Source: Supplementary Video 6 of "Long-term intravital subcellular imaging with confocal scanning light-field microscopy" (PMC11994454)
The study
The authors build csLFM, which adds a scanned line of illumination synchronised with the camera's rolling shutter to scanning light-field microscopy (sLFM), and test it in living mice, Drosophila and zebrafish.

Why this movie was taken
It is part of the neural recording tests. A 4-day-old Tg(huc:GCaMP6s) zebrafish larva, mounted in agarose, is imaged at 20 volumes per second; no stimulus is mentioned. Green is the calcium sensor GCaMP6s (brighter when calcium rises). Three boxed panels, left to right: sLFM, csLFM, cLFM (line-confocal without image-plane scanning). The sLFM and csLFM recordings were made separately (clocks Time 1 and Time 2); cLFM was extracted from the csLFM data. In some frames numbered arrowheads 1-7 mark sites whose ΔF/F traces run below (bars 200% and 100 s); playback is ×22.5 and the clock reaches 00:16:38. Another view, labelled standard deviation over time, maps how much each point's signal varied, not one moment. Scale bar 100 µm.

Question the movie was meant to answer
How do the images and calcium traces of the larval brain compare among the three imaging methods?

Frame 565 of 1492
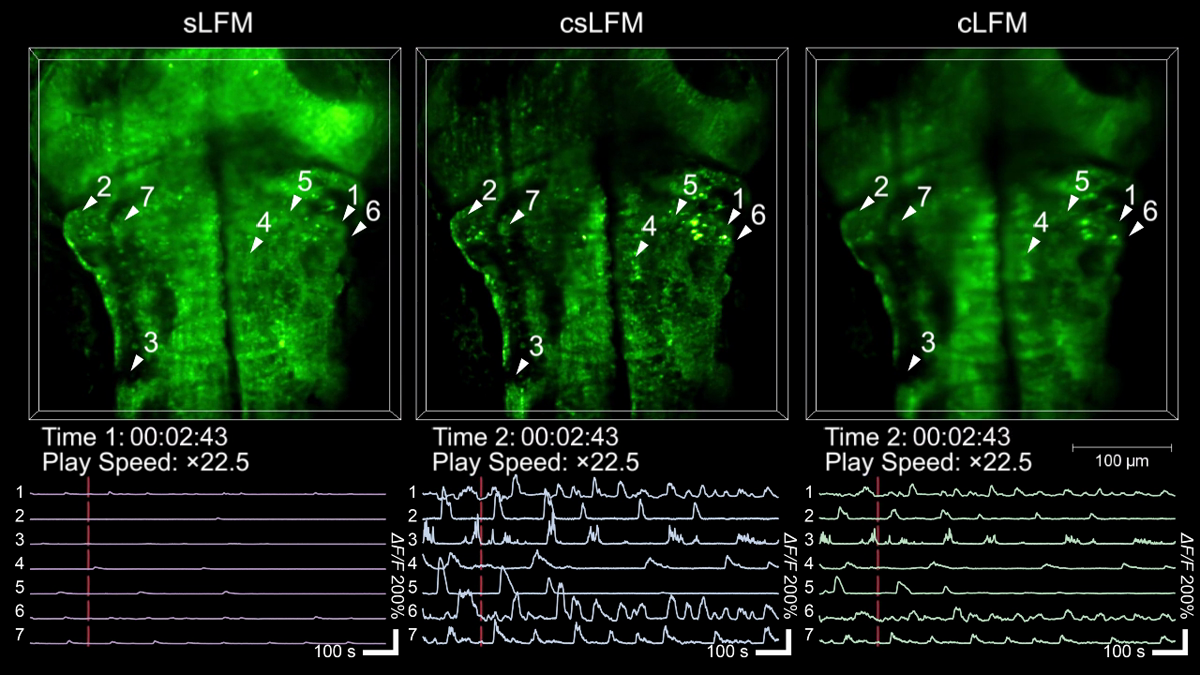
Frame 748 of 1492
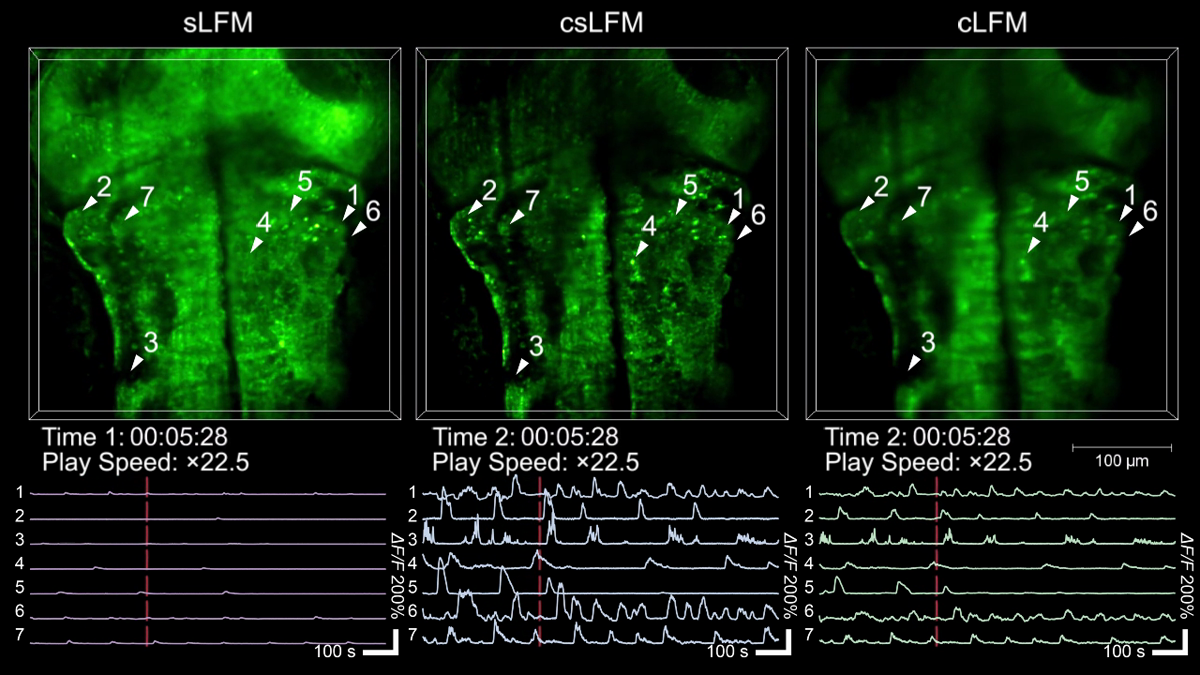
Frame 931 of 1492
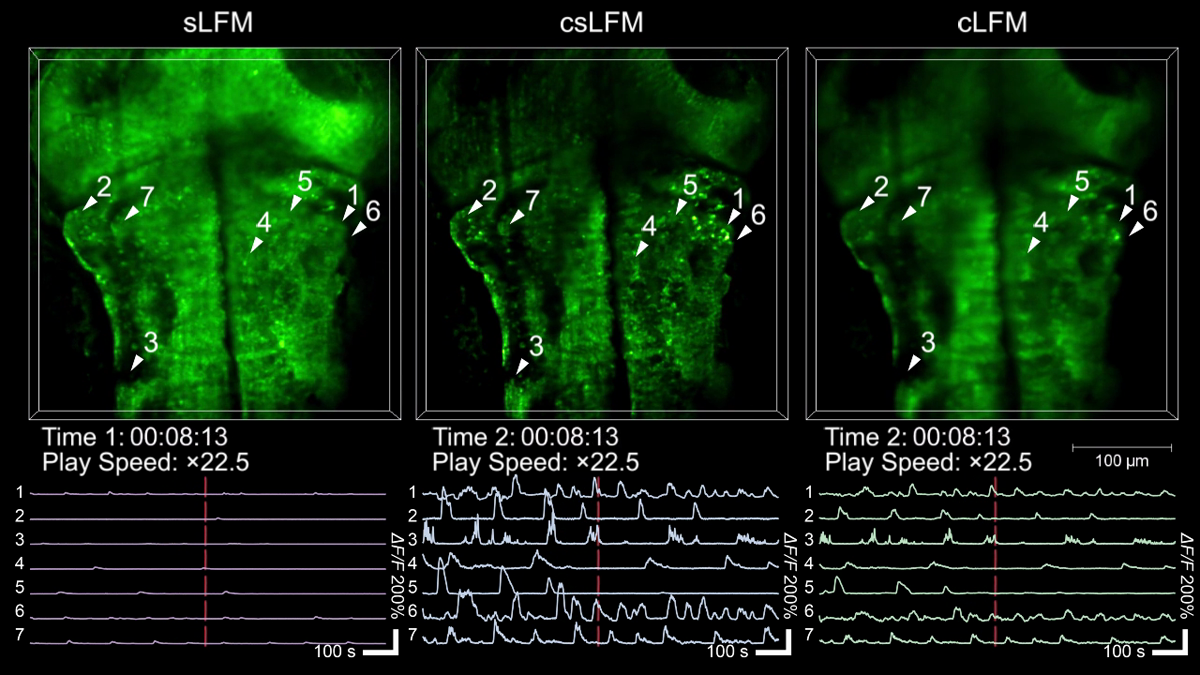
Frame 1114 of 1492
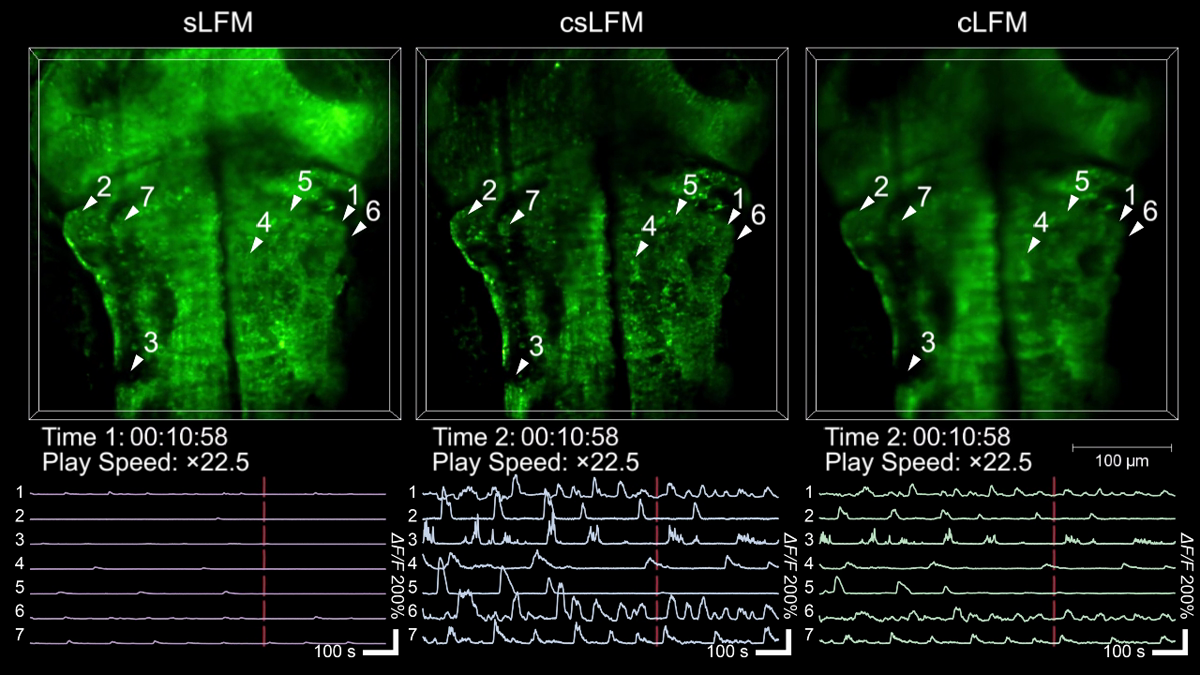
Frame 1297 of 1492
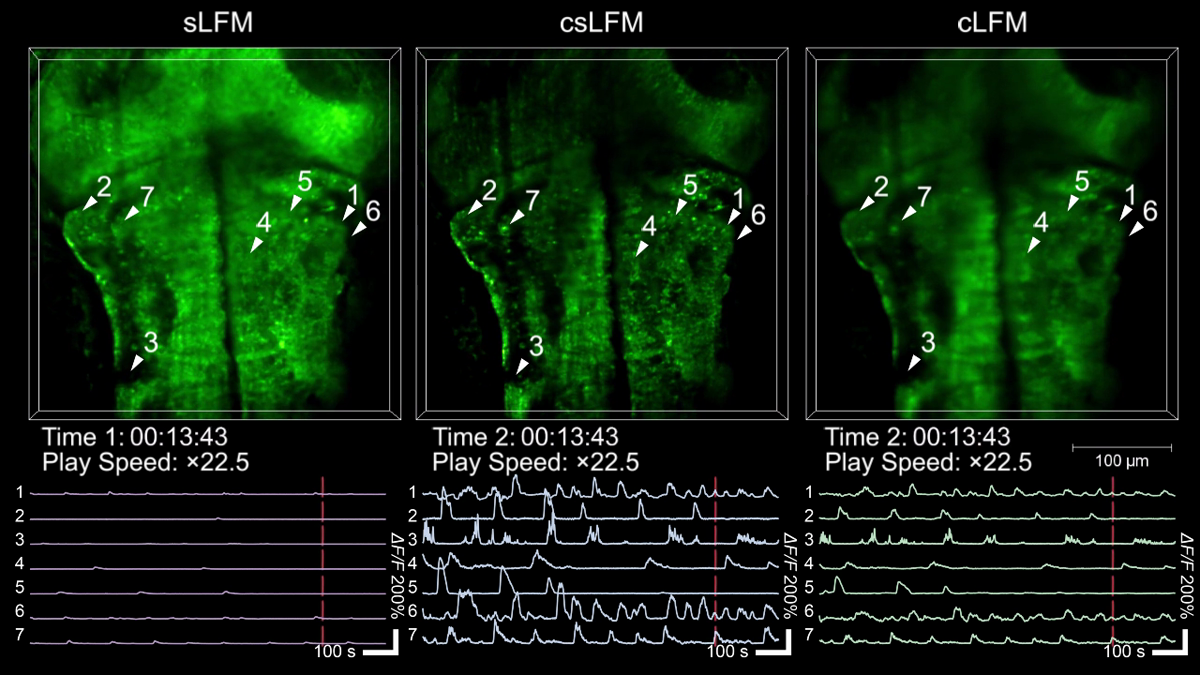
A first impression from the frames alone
Two intermingled groups fire in a fixed order three times, then the first drops out and the second becomes frequent. In csLFM the site 5 group fires near 0:45, 3:40 and 5:50. The site 1/6 group follows each time, near 1:40, 4:15 and 6:22, so the lag shortens from about 55 s to about 30 s. After about 6:10 site 5 gives no further strong episode, while the site 1/6 group goes from three episodes in over six minutes to one roughly every 40-80 s. The handover and the speeding up fall at about the same time. One possible explanation (inference) is that the site 5 group primes and then suppresses its neighbours, so its silence releases them. A change of brain state that shifts drive from one group to the other is also possible. Three pairs cannot establish a causal order. The notes treat the two groups separately and do not describe this sequence.

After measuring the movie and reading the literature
Two mixed neuron groups: handover did not repeat
In one zebrafish larva a group of hindbrain neurons was active before a second, intermingled group three times and then nearly stopped while the second burst more often, but a separate recording of the same region showed no such handover or speeding up, so one group releasing the other is unlikely although a loose link in timing remains possible.

First, the limits. No larva was silenced, no behaviour was recorded and only one fish is shown, so no cause can be tested. One new test also went partly against my reading.

The reader saw something real. In csLFM, cells of the right lateral cluster grouped by whole traces form intermingled ensembles: A (12 cells, site 5), C (9 cells, sites 1/6) and a small B set of 3 cells. A is strongly active at about 48, 223 and 353 s, and C begins 57, 35 and 32 s after A begins, in 3 of 3 cases. A then has no strong bout, while C intervals shorten from 151 and 127 s to 40-78 s. Drift, repeated frames and splices do not explain this.

Two details weaken the handover. A fades: 3 of 12 cells are already missing from its third bout, and a few fire again at 490 and 631 s. C becomes more frequent but not more active: its bouts are shorter and mostly smaller, with mean signal 1.04 before 395 s and 0.90 after.

The strongest test is inside the same movie, because sLFM is a separate recording of the same field. The C positions are a clear ensemble there too (median r 0.77, above 5,000 of 5,000 random sets). Of 10 C bouts, 6-7 have no A-like onset in the prior 60 s, and after the last A event C becomes rarer, 8 bouts then 2. This is the opposite of release. The limit is that A rests on one matched cell and its neighbours.

Against my reading, C starts 16, 22 and 0 s after the best-matched A cell, tighter than at least 98% of shifts; the five-cell A-like group gives p 0.09-0.20. In csLFM the order is not significant: 40% of shifts over the run, 9% in the first 395 s. A loose timing link therefore stays open.

I conclude that local ensembles burst spontaneously with drifting excitability (about 55%); loose coupling is about 20%, and brain state or light adaptation about 15%, since most cells are more active early in both recordings (96 of 135 and 109 of 144). Release from suppression is about 5%.

The paper plots traces but does not discuss their sequence. Spontaneous assemblies, including several within the cerebellum, and alternating hindbrain groups are already described. What is seen is an ordinary example; the useful next step is several larvae with both groups tracked and movements recorded.

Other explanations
1. Loose A-C coupling, from a shared input or A weakly recruiting C, with no release: about 20%. For: 6 of 6 A events followed by or tied with C within 57 s; sLFM single-cell p <=0.02. Against: csLFM p 0.25-0.41; 6-7 of 10 sLFM C bouts need no A; one tie; lags vary 0-57 s.
2. Change of brain state or adaptation to the 488 nm light: about 15%. For: most cells are more active before 360 s in both recordings, 96 of 135 outside the cluster in csLFM and 109 of 144 in sLFM, though bleaching and baseline estimation could add to this. Against: left-side site 2 cells keep bursting every 108-162 s, and C speeds up only in csLFM. Untested: behaviour, light-off control.
3. A primes then suppresses C, so A's silence releases C: about 5%. For: three ordered pairs in csLFM. Against: no rise in C output; C slows after A's last event in sLFM; A and C coincide once. Low A-C overlap is not unusual (15% of shifts). Dips in plotted trace 1 near site 5 events are not consistent across C cells in the image (8 cells -0.62 to +0.27, one contaminated cell up).
4. Artefact: about 5%. Against: no drift or splice, and adjacent cells differ. Bleaching may shrink amplitudes but cannot speed up C.

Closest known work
Nearest opened: PMC9940913 (passages). Spontaneous whole-brain zebrafish activity splits into about 200 assemblies, and the cerebellum into several overlapping bilateral ones. Same: several spontaneous co-active ensembles in a region. Left as new: only the details here, mixed one-sided groups with 10-55 s bouts and one membership (C) stable across two recordings.
PMC5608914 (passages opened): hindbrain oscillator, left-right antiphase, period about 20 s. Same: spontaneous alternation. Differs: bilateral, faster, regular.
PMC5701187 (passages opened): granule cell population during optokinetic behaviour. Same: possibly the region. Differs: stimulus-driven.
Abstracts only: PMC8260785 (ramping before spontaneous saccades), PMC7617382 (brain-wide patterns from pairwise interactions), PMC6525332 (resting networks in development).
No paper found describes this exact sequence; 7 searches were made.

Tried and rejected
First sLFM alignment (whole panel, 9,-4 px) matched cells poorly and was replaced by local registration (12,1 and 12,2 px). Most A cells had no sLFM partner within 3 px. B: 0 of 3 A events show a consistent A-to-B lag (22, 14, 51 s; p 0.38). A with left group L overlapped more than in essentially all shifts (r=0.32), one of five pairs tested and both decline. An earlier version of this report stated 4 of 12 cells missing in A's third bout; the count is 3. cLFM was not used as a repeat because it comes from csLFM data. Naming the region (cerebellum or nearby) is inference from the fold. Data are a compressed 8-bit projection with some clipping.

